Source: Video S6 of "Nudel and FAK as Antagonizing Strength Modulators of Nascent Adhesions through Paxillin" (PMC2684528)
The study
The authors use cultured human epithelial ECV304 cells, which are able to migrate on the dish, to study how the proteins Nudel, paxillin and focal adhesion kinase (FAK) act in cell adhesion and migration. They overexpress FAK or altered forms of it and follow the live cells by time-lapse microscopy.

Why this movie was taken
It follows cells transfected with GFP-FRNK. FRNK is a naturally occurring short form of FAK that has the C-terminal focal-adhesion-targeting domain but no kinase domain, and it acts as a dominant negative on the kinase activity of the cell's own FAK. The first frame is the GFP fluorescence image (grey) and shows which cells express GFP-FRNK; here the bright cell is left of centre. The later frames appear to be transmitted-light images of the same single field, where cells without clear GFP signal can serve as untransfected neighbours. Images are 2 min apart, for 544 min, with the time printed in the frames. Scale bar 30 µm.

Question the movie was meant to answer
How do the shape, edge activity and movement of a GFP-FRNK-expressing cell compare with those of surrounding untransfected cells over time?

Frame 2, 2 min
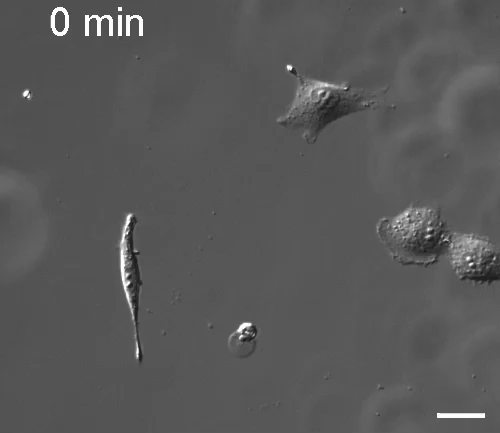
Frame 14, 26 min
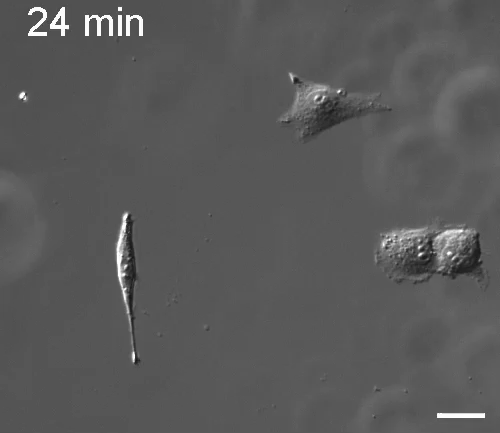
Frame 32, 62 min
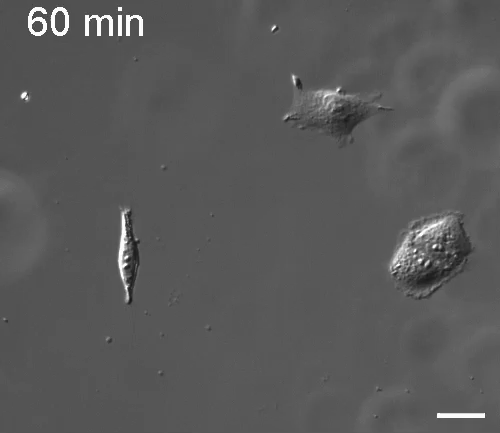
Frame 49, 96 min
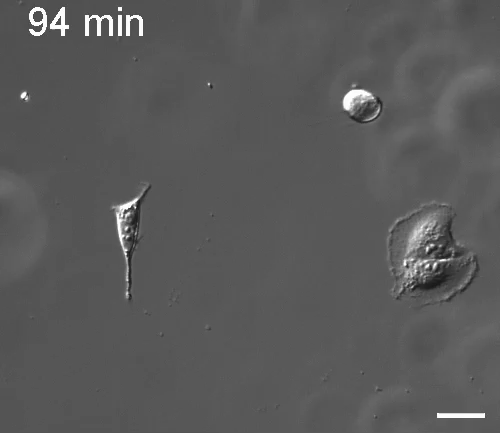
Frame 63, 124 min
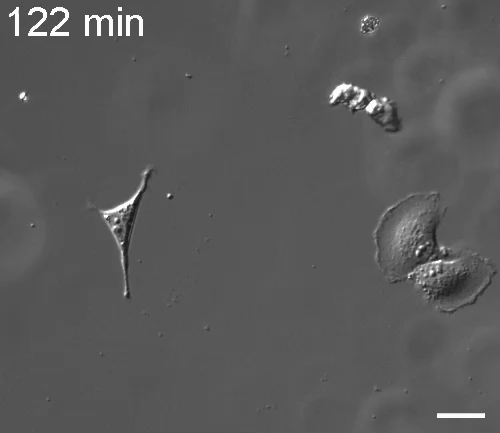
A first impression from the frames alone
The neighbour pair orbits in one sense for almost a full revolution, even while apart. Seen in frames: I estimated by eye the line from the doubtful control (faint GFP streak) to the better control. It turns counterclockwise at every sampled time. The better control lies to the left at 0-24 min, below at about 76, lower right at 122-148, right at about 206, upper right at 230-258, directly above by about 340 and upper left by 418. This sums to roughly 300 degrees or more. The notes treat the first pivot, the 'return along the tether' and the second parting as separate events; they may be one persistent orbit. The turning is fastest in close contact (24-122 min) and slower while only a tether joins the cells. Established knowledge: confined cell doublets can rotate persistently, and some cells have intrinsic turning bias. Here the pair is unconfined and the sense survives loss of broad contact. Inference: each cell may keep a lateral turning bias, or the tether may act as a pivot. The daughters' axis swings mainly the other way (about 258-390 min) and then partly back, which argues against one fixed chirality for all cells.

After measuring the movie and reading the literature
Two touching cells circle each other once
In this film one pair of neighbouring cells circles almost once in seven hours in a single direction, which looks like the pair-rotation already known from other cultured cells; no other pair or group measured in the paper's films turned so far without reversing.

What cannot be settled comes first. The cause of the turning is untested: there is one pair, one re-contact and no perturbation, and a chance explanation is not excluded.

The observation itself stands. Two neighbours on the right of the GFP-FRNK movie were followed by their nucleoli. The line joining them turned 333 degrees counterclockwise in 416 min. No 60-min step is negative; 5 of 199 overlapping 20-min steps are, by at most 9 degrees, within tracking error where the nuclei nearly overlap. Identity is secure through the crowded phase. One of the two has a faint GFP streak nearby, so it is not a clean control.

"Even while apart" must be narrowed. The contact phases hold 73% of the turning, and on the first tether the angle almost stood still for an hour. Yet unsigned tangential speed is about 21 um/h near and far, which counts against contact as the engine.

I favour adhesive cells with oppositely directed outer lamellae sliding past each other; the shapes are seen, the mechanism is inferred. A bonded-walker null gave 330 degrees in under 2% of runs at the observed speed. A stricter surrogate with the observed distances gave 0.5% for 10-min memory, but 17% at 60 min and 33% at 200 min. Since the pair was chosen because it turned, chance stays open.

Fixed handedness is not supported. Of five pair-like cases, two turn counterclockwise (this pair; S2, about 157 degrees) and three clockwise (S6 daughters, 60 degrees then partly back; S4 mobile cell, about 293 degrees then back by about 100; S4 transfected pair, about 95). The last two share one trio, and these values are from hand points. Both focal cells have net counterclockwise headings but backtrack by 60-110 degrees. Only one of five turned nearly fully without reversal, and none of five other movies repeats it.

The source paper does not report it. Figure 6C shows the field but tracks only the FRNK cell; Figure S6D plots Opn and FRNK speeds; the text mentions only arc-like lamellipodia in neighbours.

The phenomenon is known. In PMC8491951, 57 unconfined MDA-MB-231 doublets almost invariably rotate, with a mean period of 305 min, slowing when stretched and sometimes reversing. Free T84 colonies rotate in either sense. What is left as new is another cell line and one resumption in the same sense after near-separation, which is close to a coin toss. Low interest unless many pairs are scored.

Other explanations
1. Chance: persistent motion without a rotation mechanism (about 18%). Two walkers on a soft bond reached 330 deg in 0-1.8% of runs at about the observed speed (0.3-0.45 um/min) and in up to 4% at 0.6. But a surrogate keeping the observed distances and tangential speed reached it in 0.5% (10-min memory), 3% (20 min), 11% (40 min), 17% (60 min) and 33% (200 min) of runs; with backsteps <= 20 deg, 0.1-29%. Raw tangential velocity correlation stays 0.5-0.7 out to 60 min, which fits either a constant drive or long memory. So the test does not reject chance if memory is an hour or more, and the pair was picked because it turned.
2. Intrinsic turning bias in each cell (about 10%). For: net headings counterclockwise in both (A +202 deg after a peak of +313; B +226 deg); B's lamella swings on after the tether is gone. Against: A turns back about 110 deg, B about 60 deg; S6 daughters turn 60 deg clockwise, then 32 deg back; S4 goes clockwise, then reverses. Sense among the 5 cases: 2 counterclockwise, 3 clockwise (two of them from the same S4 trio).
3. Tether as a driving pivot (about 2%). Against: turning is slowest on the tether.
4. Swapped identity: rejected.
5. FRNK in the faint-GFP cell: faint streak near B in frame 1; B crawls with a broad lamella; not testable.

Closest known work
Nearest, PMC8491951 (opened, passages): 57 unconfined MDA-MB-231 doublets almost invariably rotate, period 305 +/- 371 min, with intermittent reverse-turns, angular speed anti-correlated with displacement from the centre (r about -0.3). A model with self-propulsion and adhesion alone reproduces it, including stretched rotation. Same: free substrate, two cells, comparable rate (449-min period overall here, 255 min in first contact), slower when stretched. Left as new: ECV304 cells, and one instance of near-separation to a thin tether with the sense kept on re-contact, which the passages read do not describe. It cites Tanner et al. 2012 (PMC3277511), which I could not open.
PMC9943890 (opened, passages): free T84 colonies rotate persistently, either sense equally often; colonies, not pairs.
PMC12387757 (not opened, abstract only): chiral nuclear rotation in isolated epithelial cells; a lead for rival 2.

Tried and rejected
Identity swap: rejected. Reversal before parting: none beyond tracking error at 60 min scale. Slowing because drive is lost when apart: not supported, unsigned tangential speed unchanged. One fixed handedness for all cells: contradicted by S4 and by the daughters. Persistent-walk chance: NOT rejected when memory is an hour or more. A surrogate with the observed mean drift reached 330 deg in 60% of runs, so the comparison can detect a driven turn but is not sharp. Of 8 literature searches, none returned an ECV304 doublet study; this is not proof of absence.

